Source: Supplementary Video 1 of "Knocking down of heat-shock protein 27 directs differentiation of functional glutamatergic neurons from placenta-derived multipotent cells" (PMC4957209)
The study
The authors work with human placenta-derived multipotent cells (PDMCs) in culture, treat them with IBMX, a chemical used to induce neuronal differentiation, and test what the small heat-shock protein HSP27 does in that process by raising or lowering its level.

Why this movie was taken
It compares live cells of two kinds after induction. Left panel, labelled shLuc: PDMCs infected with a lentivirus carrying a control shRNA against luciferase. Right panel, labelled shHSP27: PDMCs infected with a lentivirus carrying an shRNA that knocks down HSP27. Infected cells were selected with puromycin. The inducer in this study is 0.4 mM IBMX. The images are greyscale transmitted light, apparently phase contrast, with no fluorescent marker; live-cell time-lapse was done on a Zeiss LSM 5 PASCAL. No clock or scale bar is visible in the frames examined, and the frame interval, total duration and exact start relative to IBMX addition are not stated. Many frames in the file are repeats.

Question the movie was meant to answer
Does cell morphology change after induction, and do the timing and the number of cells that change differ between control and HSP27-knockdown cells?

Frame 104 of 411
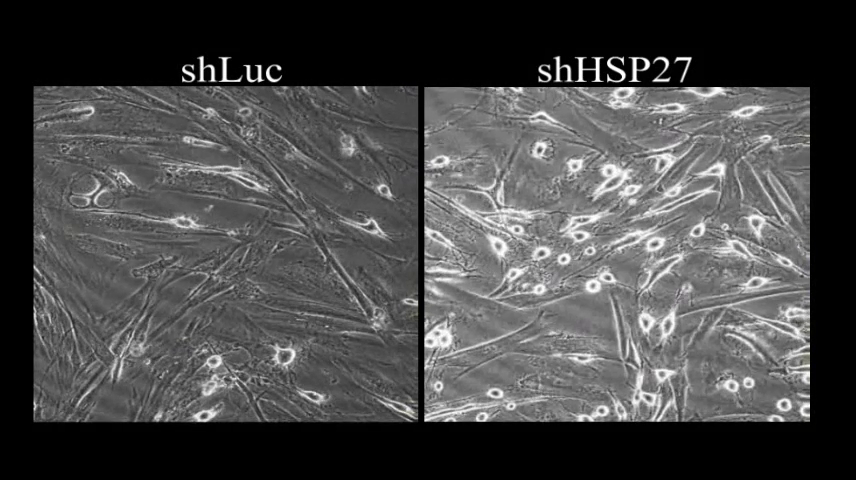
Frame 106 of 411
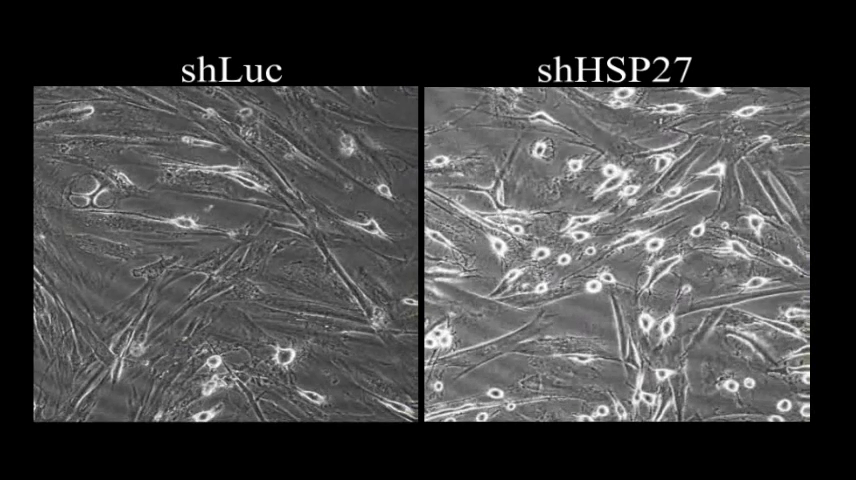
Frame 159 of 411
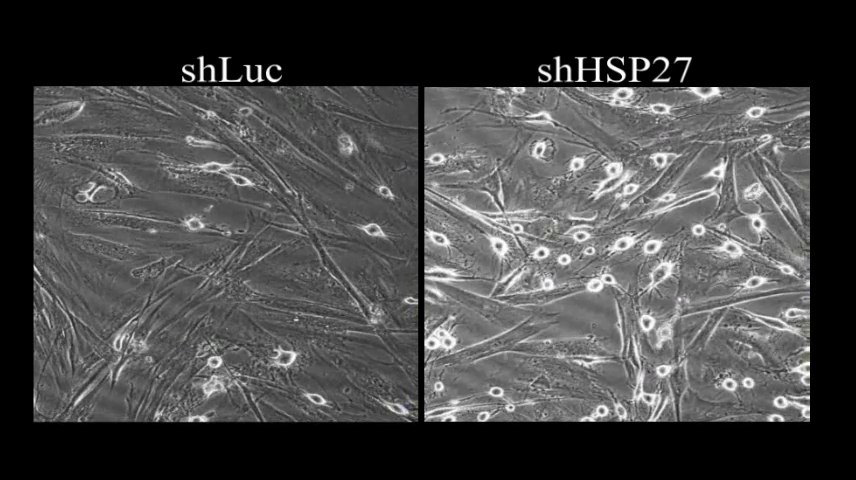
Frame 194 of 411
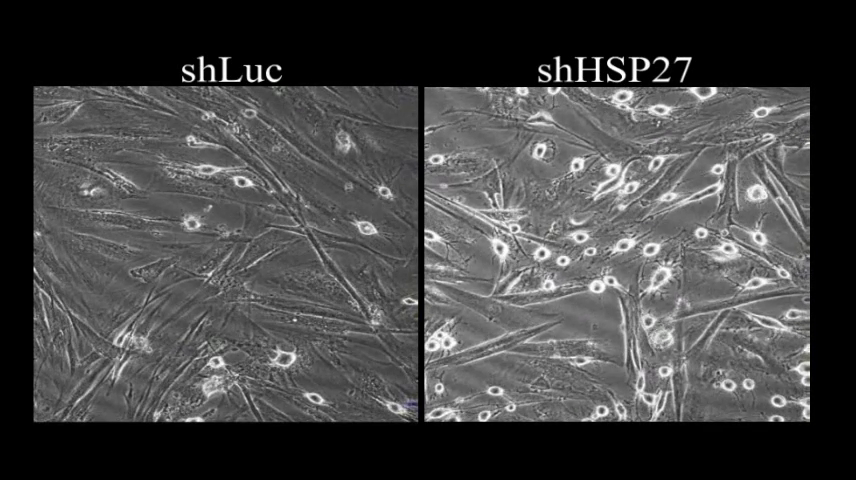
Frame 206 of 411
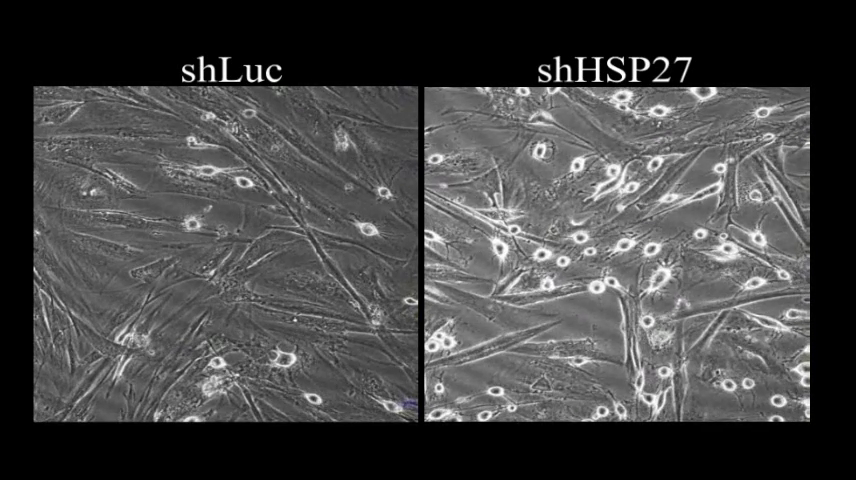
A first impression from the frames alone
A small phase-dark triangle creeps steadily away from a compact bipolar cell along its neighbour: possible slow neurite tip. Seen: from about frame 104 a small, sharp, dark triangular patch lies next to the bipolar cell's body. In the sampled frames it then moves in one direction along the spindle, keeping roughly its size, until about frame 360, and is nearly still afterwards. The cell body moves much less, so the separation grows severalfold. The notes do not mention it. Inference: a thin process may be extending with a growth-cone-like tip along the spindle. That would be the only candidate for sustained outgrowth and would qualify the summary's 'no sustained regrowth'. Alternatives are the apex of a gap or web between two sliding cells, a zipper-like fork between adhering processes, or a particle carried along the cell surface.

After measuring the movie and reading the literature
Creeping dark triangle is probably a turning particle
In the one HSP27-knockdown culture filmed, a small dark triangle creeps away from a compact cell while keeping its size and turning through about 120 degrees; a faint line towards the cell is seen for part of the time and then lost, so it is more likely a small carried particle than a growing nerve-like process, though this is not proved.

The question was whether, in a culture where most cells shrink and round up after induction, one compact cell slowly sends out a process whose tip appears as a small dark triangle. This is one object in one movie.

The result that speaks most for that reading comes first. A dark path between triangle and cell body beats all six control paths in 26 of 27 distinct images at frames 209-303. It then fades: 4 of 10 at 304-343 and 0 of 19 at 344-408. A genuine thin process nearby is deeper in all 56 images. A temporary shaft, or a fold lying in line, is therefore real enough to keep the neurite reading alive. Labels or polarised light would decide it and are not available.

The motion itself is confirmed. The triangle travels about 45 px while the cell body moves about 15 px and the panel drifts under 3 px; separation grows from 14.9 to 40.4 px. It slows steadily. It was already visible before frame 104, and may be a dark speck present beside the same cell from frame 4, although that link is inferred.

I still favour a small angular particle, at about 0.7. In all 82 cleanly segmented images of 92, the outline is triangular with nearly constant area, and it turns in order through about 125 degrees; image matching gives about 120 degrees, convincingly only after frame 209. A simulated triangle and round cell centres bracket the shape score. The triangle goes on moving and turning when the dark path can no longer be detected. At frames 244-316 a bright rim lies between it and the path, although that rim is weak earlier and later. Growth cones change outline and gaps open or close, so a constant turning outline suggests a stiff body; that step is inference.

Several facts do not fit neatly. The interior turns grey around frames 199-254, the object is not always darker than the neighbouring cell, and it outruns the texture beside it. A second triangle in the same culture changed form and was dropped as support.

Seen: motion, constant outline, turning, temporary dark path. Untested: what it is made of, whether it lies on or in a cell, what moves it. Cells carrying beads and irregular microparticles is established.

The paper describes Video 1 only by onset and number of neuron-like cells; Figures 1 and 3-7 do not show this object. Repetition is untestable. The event should not be used as evidence of sustained outgrowth.

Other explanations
1. Neurite tip or growth cone: about 0.12. For: directed motion along a cell edge, and the dark path in 26 of 27 images at 209-303. Against: path beats the null in 0 of 19 images at 344-408, while a real thin process beside it scores deeper than the test path in 56 of 56 images and beats the null in 53 of 56; bright rim between path and triangle at 244-316; ordered 120 deg turn of a constant outline is not expected of a growth cone (inference). The dark path may be a fold or striation of the flat cell (seen as a streak from a dark dot near the soma), which is inferred.
2. Organelle, micronucleus or cell fragment of triangular outline: about 0.10. Grey interior at 199-254 fits; straight sides and turning do not exclude it at this resolution.
3. Gap apex, web or zipper fork: about 0.07. For: it lies where spindle edge and bipolar process converge, and interior at 254 is near substrate grey (94 against 104). Against: closed outline, ordered rotation, and darker than bare substrate in 4 of 4 frames measured; the adjacent spindle patch hardly moves.
4. Stage drift, repeated frames or compression: under 0.01.

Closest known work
PMC10937934 (opened, passages), the nearest: fibroblasts take up irregular micron-sized diamonds and transport them. Same: irregular particles moved by fibroblast-type cells. Differs: known labelled particles with tested mechanism; here the object is unidentified. Nothing biological is left as new.
PMC5299216 (opened, passages): a bead on a fibroblast lamellipodium is carried towards the nucleus by actin flow. Differs: direction here is away from the nearby soma, and the carrying cell is not identified.
PMC2518865 (opened, passages): virus particles carried along actin-rich protrusions; far smaller cargo.
PMC8187441 (opened, passages): phase time-lapse of adult stem cells reports shrinkage, then new neurites from round cells, and micronuclei movement; relevant if rivals 1 or 2 were right.
PMC5638882 (search listing only): rotation of rod-shaped cargo in live cells.

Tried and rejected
Withdrawn from the first draft: (a) a second triangle in the lower left as support for debris. In closer images it goes from apex-down to a four-sided outline at 79-94 and then a different apex-up pattern, so it is not shown to be one rigid body. (b) 'Darker than the cells' fails at frame 254. (c) The shaft test on nine frames understated the dark path, so it was rerun on 56 images.
Automatic backward tracking jumped to the spindle edge. Ten segmentations were excluded. The first rotation script returned nothing and was rerun. Straight-line and perpendicular profiles are confounded by the bright process: they show a weak dark flank. Texture matching was noisy and gives only suggestive co-drift. Literature searches on rotation and HSP27 found no direct match.

